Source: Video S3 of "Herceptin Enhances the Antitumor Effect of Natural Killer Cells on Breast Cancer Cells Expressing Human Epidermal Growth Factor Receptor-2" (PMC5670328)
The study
The authors expand human natural killer (NK) cells from the blood of breast cancer patients with IL-2 and IL-15 for 15 days, in flasks coated with Herceptin (an anti-HER2 antibody), control human IgG1, or PBS only (blank), and compare the resulting NK cells, including their behaviour with breast cancer cells.

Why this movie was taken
It is the IgG1 (control antibody) condition of the live-cell co-culture assay. NK cells from IgG1-coated flasks are mixed with SK-BR-3 cells, a HER2-positive human breast cancer line, at 40 NK cells per target, in medium without IL-2. The larger green cells are targets, labelled with a carboxyfluorescein succinimidyl dye; the smaller unlabelled cells are NK cells. Single panel, green fluorescence over a transmitted-light image, 40× objective, 37°C. Cells settled for 2 min, then images were taken every 30 s for up to 2 h; the exact time span and frame interval of this 120-frame file are not stated. No clock or scale bar is visible in the first and last frames.

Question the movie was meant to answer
How do IgG1-treated NK cells behave over time in the presence of the target cells, in movement, shape and contact?

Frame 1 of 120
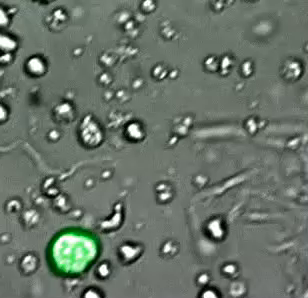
Natural killer cells search for abnormal cells by crawling and touching them, weighing activating receptors such as NKG2D against inhibitory receptors that read HLA class I. When activation wins, an NK cell is known to stop, flatten onto its target, build an actin-rich synapse and release perforin and granzymes through it. Here the NK cells were expanded on IgG1, whose Fc part can engage their CD16, so this control asks how they move, change shape and make contact without prior exposure to Herceptin. The background mentions no antibody added to the co-culture, so any attack would probably rely on natural cytotoxicity.

The single SK-BR-3 cell in view is alive by appearance: it is round, smooth-edged and still holds its esterase-trapped dye, which argues for an intact membrane. It has settled but not spread. Most NK-sized cells around it are also round, so they are resting or not yet adherent. One beside the target is bent and elongated with a narrow end, the polarised shape of a crawling lymphocyte, and another is angular. A small round cell lies close against the target's edge, but proximity alone does not show a synapse. Many smaller granular bodies are probably dying cells or fragments from the culture.

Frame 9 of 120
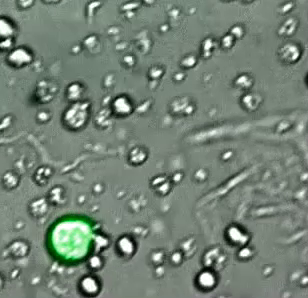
The polarised NK cell has found the target and converted its search into physical contact. It bunches, stretches toward the SK-BR-3 cell and touches it with its broad front while the narrow end trails behind, probably as a uropod. This fits amoeboid crawling, in which actin pushes the front forward and myosin squeezes the rear. The NK cell then slides along the target's margin, shortening into a compact, irregular body that still touches it. Integrins such as LFA-1 binding ICAM-1 probably provide the grip. Because the contact site keeps moving, this looks more like scanning than a fixed synapse, though the latest rounding could be the start of arrest.

Fine projections now bridge the two cells; they may be NK protrusions or pulled target membrane, and some of their brightness could be target glare. The target remains round and dye-filled, so no lysis is visible. The nearby angular NK-sized cell has rounded up without joining, and the small round neighbour stays at the target's edge.

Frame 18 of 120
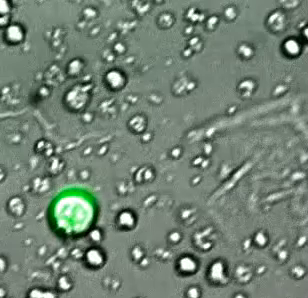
The NK cell is still scanning its target: rather than arresting into a fixed synapse, it crawls around the SK-BR-3 cell, so the rounding noted earlier was not the start of arrest. It becomes wedge-shaped as it passes the small round neighbour, then lies stretched along the target's margin before reaching the far side. There it turns and pushes a narrow process inward, and its body now largely overlaps the target's edge. It is probably wedging beneath or over the rounded, poorly spread target; a projected image cannot distinguish this from true entry. Continued adhesion with a moving contact suggests that integrin grip and actin flow still outweigh any stop signal from activating receptors.

The target keeps its dye and round outline, so lysis is not evident. Dye signal bulging away from the NK cell appears when the whole field is drifting, so it reflects movement between the two exposures rather than nudging or blebbing. Farther off, another NK-sized cell elongates and moves close to a round one, so motility is not limited to the target-bound cell.

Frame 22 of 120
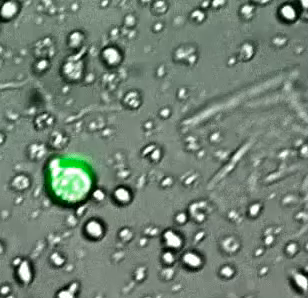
The NK cell keeps patrolling its target's surface instead of settling on one spot. From the side where it wedged in, it pushes outward as a short point, then moves along the flank until it forms a bright lobe at the rim roughly opposite the small round neighbour. This steady travel while attached probably reflects integrin bonds forming at the front and releasing at the rear, with activating signals too weak to arrest the cell.

The small neighbour also shifts along the rim, in the opposite sense, so rotation of the target alone cannot explain both movements. The target stays rounded and dye-filled, with no sign of lysis. Its dye crescent comes and goes between frames and stays on the same side wherever the NK cell sits, so it is probably a channel offset, not nudging or blebbing. The NK lobe's brightness is likewise probably overlap, not dye transfer.

Farther away, two NK-sized cells elongate and draw closer together, so other cells are motile without engaging the target.

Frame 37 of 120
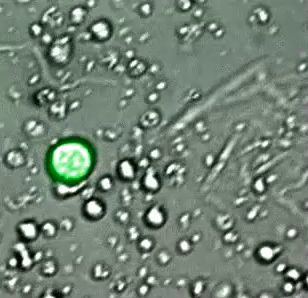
The NK cell keeps circling its target and closes its first full lap, gripping without committing to one site. It emerges from the overlapped rim as a compact body, stretches along the flank, squeezes between the SK-BR-3 cell and the small round neighbour, rounds briefly, then flattens into a crescent on membrane it had already passed about 22 frames earlier. The steady pace and constant direction are a moving contact; in other work IL-2-activated NK cells also ran several laps around a target, called motile scanning (PMC3945532). Alternating extension and contraction fits actin-driven advance with myosin squeezing on transient integrin bonds. The crescent widens contact, but similar flattening on the flank did not last, so it is not yet evidence of a synapse.

The emerging cell is undyed, supporting overlap rather than dye transfer and arguing against lasting entry into the target. The small neighbour is left slightly apart from the target, so its contact was probably weak. The target stays round and dye-filled, with no visible lysis.

The two motile cells that had drawn together separate; one becomes wedge- or teardrop-shaped and crawls toward the target's vicinity, stopping short of contact.

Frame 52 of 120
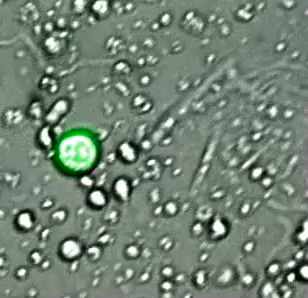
The NK cell's patrol ends: after about one and three-quarter turns around the target, always in the same direction at roughly 15° per frame, it stops travelling and holds one sector of rim. It gathers from the crescent into a compact body with fine projections, thins as it partly overlaps the SK-BR-3 rim, and reaches the far flank by about frame 45. From then on it changes shape but hardly moves along the rim, and fine strands remain beside it, probably retraction fibres or membrane tethers. The halt could mean stronger adhesion or rising activating signals. In other work NKG2D ligation gives NK cells a stop signal with symmetrical spreading, whereas LFA-1 alone gives asymmetrical shape and migration (PMC2707003); the restless, unspread shape here therefore argues against a settled synapse.

The teardrop cell that had stopped short of the target now crawls past it. It stretches into a rod, passes around the flank away from the small neighbour, and ends elongated beside the first NK cell, perhaps by chance or guided by chemokine. A second tailed cell also moves in, stopping by a round neighbour.

The small round neighbour touches the rim again, possibly passively. The target remains round and dye-filled, so no lysis is visible despite prolonged contact.

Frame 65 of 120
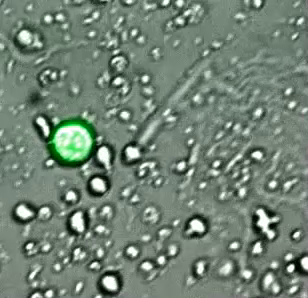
The first NK cell keeps to the sector of target where it stopped, while its body swings about that foothold. It goes from lying along the SK-BR-3 flank to standing end-on, stretched outward like a rod, then bunches into a wedge and lies back along nearly the same stretch of rim. Pivoting on a retained foothold suggests a firmer integrin-based grip while the cell body keeps probing. The end-on phase narrows the contact, so a mature, spread synapse is not evident.

The rod-like cell beside it crawls away without joining, weakening the idea of recruitment. Instead, the tailed cell stretches past its round neighbours, then shortens at the target's opposite side, broad end near the rim and uropod-like tail trailing away. The target may now have two NK contacts.

The small round neighbour comes off the rim. Elsewhere, a round cell turns angular and another extends several branches, so motility is widespread. The target stays round and dye-filled, with no visible lysis.

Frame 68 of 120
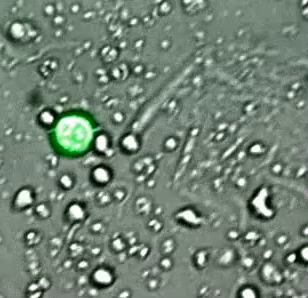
Two NK cells now hold the target at once on roughly opposite sides, so the second contact suggested earlier looks real. The second NK cell draws in its tail and becomes a compact oval against the SK-BR-3 rim, with a small knob left at its far end, probably the retracted uropod. Losing crawling polarity while staying put fits a stop signal or firmer integrin adhesion, though contact is still brief and not visibly spread.

The first NK cell keeps its foothold but swings outward again, then contracts from a rod into a ball at the same sector. Myosin-driven rounding could precede arrest, but its earlier rounding was temporary. Fine strands on both sides of the target persist, consistent with membrane tethers or retraction fibres.

The target remains round and dye-filled, so double engagement has produced no visible lysis. Farther off, the branched cell consolidates into a bent wedge and the angular cell draws out into a spindle, so both are repolarising without target contact.

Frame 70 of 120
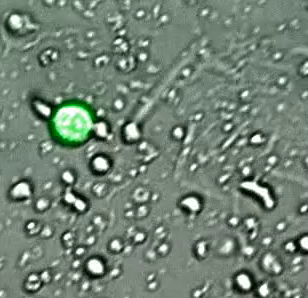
Both NK cells keep their grip on the target, but neither has arrested. The first NK cell re-extends from a ball into an end-on teardrop pointing away from the SK-BR-3 cell, so its latest rounding was again one phase of a repeated extend-and-contract cycle. A retained adhesive foothold, probably through integrins, with actin-driven protrusion still running would explain this.

The second NK cell stays compact, and a narrow bright neck now joins it to the target rim. This could be an NK protrusion gripping the target or target membrane drawn outward; glare prevents a firm reading, and the narrow junction does not show a spread synapse. The target keeps its dye and round outline, with no visible lysis.

Below them, a round NK-sized cell becomes angular, then stretches into a waisted, two-lobed form, probably local contraction during crawling rather than division. Its process reaches the small round neighbour, now farther from the target. Elsewhere, the bent wedge lengthens while the spindle shortens, so repolarisation continues without target contact.

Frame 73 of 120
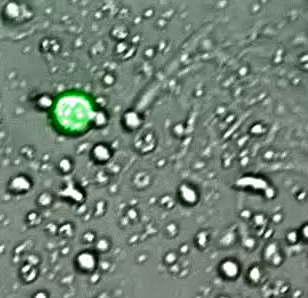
Both NK cells keep their hold on the target while their free ends continue to extend and contract, so anchorage and motility still coexist. The first NK cell quickly pulls its end-on teardrop back into a ball on the SK-BR-3 rim and stays rounded, with a faint point outward. The second draws its outer end into a thin tail reaching toward a nearby round cell, then retracts it and rounds up. Its earlier compact shape was therefore a pause rather than lasting loss of polarity.

The neck joining the second NK cell to the target persists and ends broader. This suggests a sustained attachment, perhaps with target membrane drawn outward by myosin-driven pulling, although an overlapping NK protrusion remains possible. The target stays round and dye-filled, with no visible lysis.

The waisted cell below gathers into one body, bends, then sends out three processes, one back toward the small round neighbour. Its constriction was therefore transient shape change, not division.

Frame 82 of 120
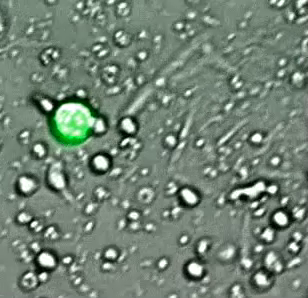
The two NK cells on the target now behave differently: one keeps its free end moving while the other stays put. The first rises from a ball into a rod standing off the SK-BR-3 rim, then shortens into a pointed wedge, still pivoting on its foothold. The second stays compact with its bright neck throughout, its steadiest contact so far. Firm integrin adhesion or a stop signal is likely, but the contact does not widen, so a mature synapse is not shown. The target stays round and dye-filled, with no visible lysis.

The three-process cell below changes most. It withdraws its processes, briefly flattens into a broader, paler disc, then repolarises with a broad front toward the target and a thin tail behind. It moves closer without making contact. Collapse of competing protrusions into one front probably reflects a switch from probing to directed crawling, though chemokine guidance cannot be inferred. Farther off, the bent wedge contracts, then stretches into a lobed form, so motility continues without target contact.

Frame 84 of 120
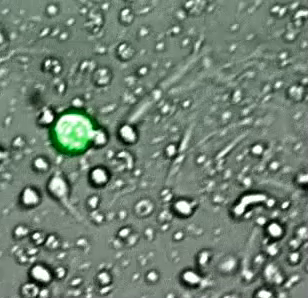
The NK cells remodel their shape faster than they change position. The first NK cell draws its pointed wedge into an oval, then an irregular, rounder body on the same stretch of target rim. This is another contraction on its foothold, probably myosin-driven. The second NK cell stays compact with its neck intact, so its attachment persists without visible spreading. The target remains round and dye-filled, with no visible lysis.

The polarised cell below does not continue its approach. Its front narrows toward the target while its tail grows longer and thinner, which suggests that the rear is still stuck as the body stretches, perhaps through slow integrin release.

Away from the target, the lobed cell straightens into a rod, then bends into a crescent, consistent with rapid cortical remodelling. Two compact cells also put out short processes, so protrusion does not require target contact.

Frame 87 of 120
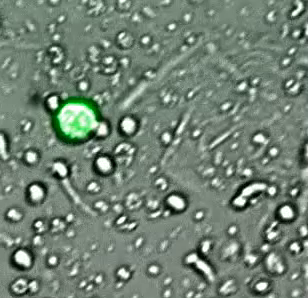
The free NK cell below the target contracts its body without releasing its rear, which strengthens the idea of a stuck tail. It first stays pear-shaped, then within about one frame gathers into a small, bright, rounded body while the long tail remains stretched out behind. Brightening fits a thicker, less flattened cell, probably through myosin-driven cortical tension and loss of front adhesion. The broad front has gone, so the apparent directed approach has stalled short of the target.

The first NK cell lengthens beside the SK-BR-3 rim, curves into a crescent against it, then rounds again. Contact therefore widens only briefly, more like renewed probing than a maturing synapse. The second NK cell keeps its compact form and neck. The target stays round and dye-filled, with no visible lysis.

Farther off, one of the two compact cells with short processes elongates into a bent rod, while the other withdraws its process into an oval, so early protrusions do not always lead to polarisation.

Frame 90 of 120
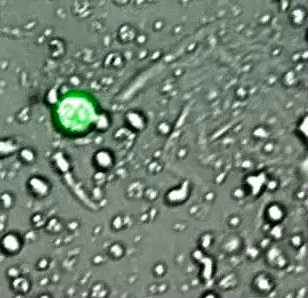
The free NK cell below the target tries to restart its front while its rear stays in place. It pushes out a short, knobbed side process, withdraws it within about a frame, then lengthens its body toward the SK-BR-3 cell without reaching it. The failed side protrusion fits actin-driven fronts competing before one dominates. The tail remains long but becomes thicker and more sharply outlined as the head briefly shrinks. That weakens a purely passive, stretched tail: cytoplasm may be squeezed rearward by cortical contraction, although a focus change could also sharpen it.

The first NK cell narrows from a rounded body against the target rim, and the second keeps its compact form and neck, so both attachments persist without clear spreading. The target stays round and dye-filled, with no visible lysis.

Elsewhere, the crescent-shaped cell becomes branched, and the oval cell that had withdrawn its process extends a broad new one, so retraction was only a pause. Another elongated cell advances up to a round neighbour, showing that crawling continues away from the target.

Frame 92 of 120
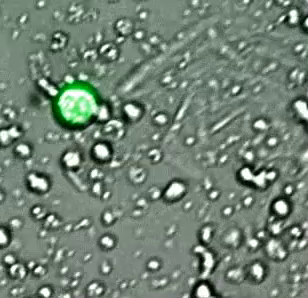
The free NK cell below the target finally frees its stuck rear, but spends the release on rounding up rather than advancing. Its head first spreads sideways into a broad wedge as the tail thins. The tail then shortens by about half, its tip pulling back from the small bodies behind it, while the head swells into a round body. Cytoplasm is probably returning to the head as myosin contracts the rear and adhesions let go. The head gains no ground toward the SK-BR-3 cell, so the approach remains stalled; the remaining tail is pale and thin.

The first NK cell swings from the target rim into an end-on oval, then a narrow, waisted rod pointing outward, again shrinking its contact. The second keeps its neck and compact form. The target stays round and dye-filled, with no visible lysis.

Away from the target, the cell with the broad new process reabsorbs it into an oval, while the branched cell elongates into a lobed form, so protrusions remain short-lived.

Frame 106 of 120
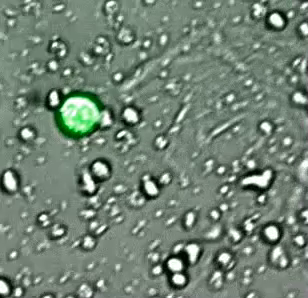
The free NK cell below the target abandons its stalled approach and crawls to the adjacent round, undyed cell. It stretches sideways, draws its remaining tail in, settles against this neighbour and changes shape there, ending as a bent rod. Rear release therefore did restore crawling, but toward a cell that may be another lymphocyte; a homotypic adhesion or chance stop is likelier than an attack.

Both NK cells stay on the target. The first swings between rod and curved forms on its foothold, then shortens into a ball and finally an oval, so anchorage still coexists with active shape change. The second keeps its neck and compact form at the same place on the rim. Late in the interval the SK-BR-3 cell shifts by roughly a quarter of its width, but cells and debris across the field shift with it, so this is bulk drift and reports neither NK pulling nor the strength of attachment. The target stays round and dye-filled, with no visible lysis.

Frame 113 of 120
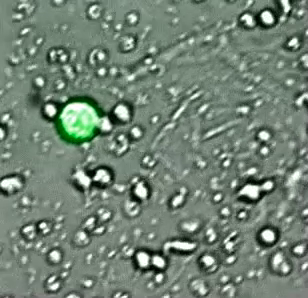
The NK attachments on the target persist while lymphocyte-sized cells nearby also cling to one another. The first NK cell contracts from an oval into a ball and slips slightly along the SK-BR-3 rim, so its foothold is not completely fixed. The second keeps its compact form and neck. The round neighbour beyond it becomes pointed, then rounds as it closes the gap to this NK cell; it may be joining actively, but has not clearly reached the target. The target stays round and dye-filled, with no visible lysis.

The free NK cell below swings around its undyed partner, briefly forms a dumbbell with it, then puts out several thin spikes. Continued remodelling makes a chance stop less likely than adhesion, probably integrin-mediated. Farther off, a wedge-shaped cell beside two round cells bends into a hook, then stretches away while its thin end stays near them, probably a uropod tether. Other cells branch and re-round without target contact.

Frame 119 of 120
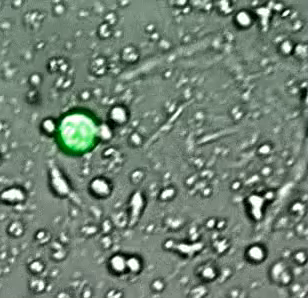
The free NK cell below the target lets go of its undyed partner and repolarises toward the SK-BR-3 cell. It lengthens outward, keeps a narrow process toward the partner as the bodies separate, then swings into a spindle with a thin tail, its tip short of the target rim. The partner stays round and intact, so this adhesion was temporary. New actin protrusion with integrin release at the rear would explain the separation, but guidance toward the target is unproven.

The wedge-shaped cell branches and separates from its two round neighbours, releasing its probable tether. Another cell rounds, then elongates.

Both NK cells remain on the target, the second with its neck and with the round neighbour still pressed against it, yet neither contact spreads. The target stays round and dye-filled: prolonged contact without visible lysis, in this one target.

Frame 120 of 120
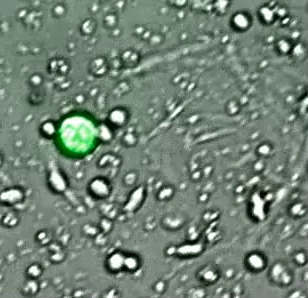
The NK cells away from the target keep remodelling within a single frame interval, while those on the target hold their shape and place. The lobed cell draws in its side projections and straightens into a smooth rod, keeping a small knob at one end, probably a uropod, although an attached fragment is possible. Nearby, an elongated cell pulls in its tail and pivots, and the branched cell narrows into a waisted body. These quick changes without target contact fit continuous actin protrusion and myosin contraction.

The free NK cell below the target stays a tailed spindle, its tip still short of the rim, so repolarisation has not yet become contact. Both attached NK cells remain compact, the second with its neck, and neither contact spreads. The SK-BR-3 cell ends round and dye-filled. In this field, the NK cells are motile and adhesive but cause no visible lysis; one target cannot show whether IgG1 exposure explains that, and sublethal or delayed damage remains possible.

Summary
NK cells search by crawling and touching; the balance of activating and inhibitory receptors is known to determine whether contact becomes a killing synapse. Here search led to adhesion without visible killing. If frames are 30 s apart, the movie spans about 60 min. By frame 9 (about 4 min) a polarised NK cell had reached the one SK-BR-3 target that stays in view. It circled that target about one and three-quarter times in one direction, one lap taking about 22 frames (11 min), probably through turnover of integrin bonds. At frames 45–46 (about 22 min) it stopped travelling and kept to one sector to the end, while its free end extended and contracted. A second NK cell attached on the opposite side at frames 65–68, lost its tail, and from frame 70 (35 min) held on by a narrow neck. A third approached, stalled with its rear stuck (frames 82–92), visited an undyed neighbour (by frame 106), then separated and repolarised toward the target by frame 119 (59 min) without touching it. The target remained round and dye-filled throughout.

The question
Many NK cells stayed motile, alternating between round, wedge, rod, branched and tailed shapes, with or without target contact. Contact with the target was prolonged: first scanning (frames 9–45), then anchorage with continued shape change (frames 46–120), and a steadier attachment by a second cell (frames 68–120). Motile scanning over several laps has been described for IL-2-activated NK cells (PMC3945532). Neither contact visibly spread, and no blebbing or abrupt dye loss was seen.

The other movies sharpen this. In the Herceptin movie a crowd of NK cells rings the target by about frame 18 and stays on it until it leaves the field; overlap hides its outline, so lysis cannot be judged there. In the blank movie the target stays round, with a few rounded cells beside it. The IgG1 target therefore looks closer to the blank one, apart from its scanning cell. But this field holds only about a quarter as many NK-sized cells as the other two, which alone could reduce crowding.

The movie answers the question partly. Contact and shape are clear, but there is only one lasting target, the whole field drifts, NK identity rests on size and lack of dye, and synapses and granule release were not labelled. One field per condition cannot show that IgG1 caused this behaviour.

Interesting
First, the first cell stopped circling abruptly yet never rounded and spread, while the second lost polarity and kept a neck. In other work NKG2D ligation stops NK cells and makes them spread symmetrically, whereas LFA-1 alone gives asymmetrical, migratory shapes (PMC2707003), so the first cell may be held mainly by integrin. I am confident of the stop and the difference, not the cause. Imaging LFA-1, F-actin, calcium and perforin, with LFA-1 blockade, would test it.

Second, the third cell left a lymphocyte-sized neighbour by frame 119 after clinging to it. Such contacts could compete with target search or pass signals between NK cells. The contact is fairly clear, its function a guess. Labelling NK cells, varying their density and blocking LFA-1 or 2B4–CD48 would help.

Third, the target's outline shrinks by about 12% in area and its dye signal by about 16%. The blank target changes similarly (about 8% and 19%), and the bright centres of round NK-sized cells also shrink here, so focus change and bleaching are likelier than NK injury. Sublethal damage is not excluded. Z-stacks with caspase and membrane-integrity reporters, longer imaging and targets without NK cells would distinguish these.

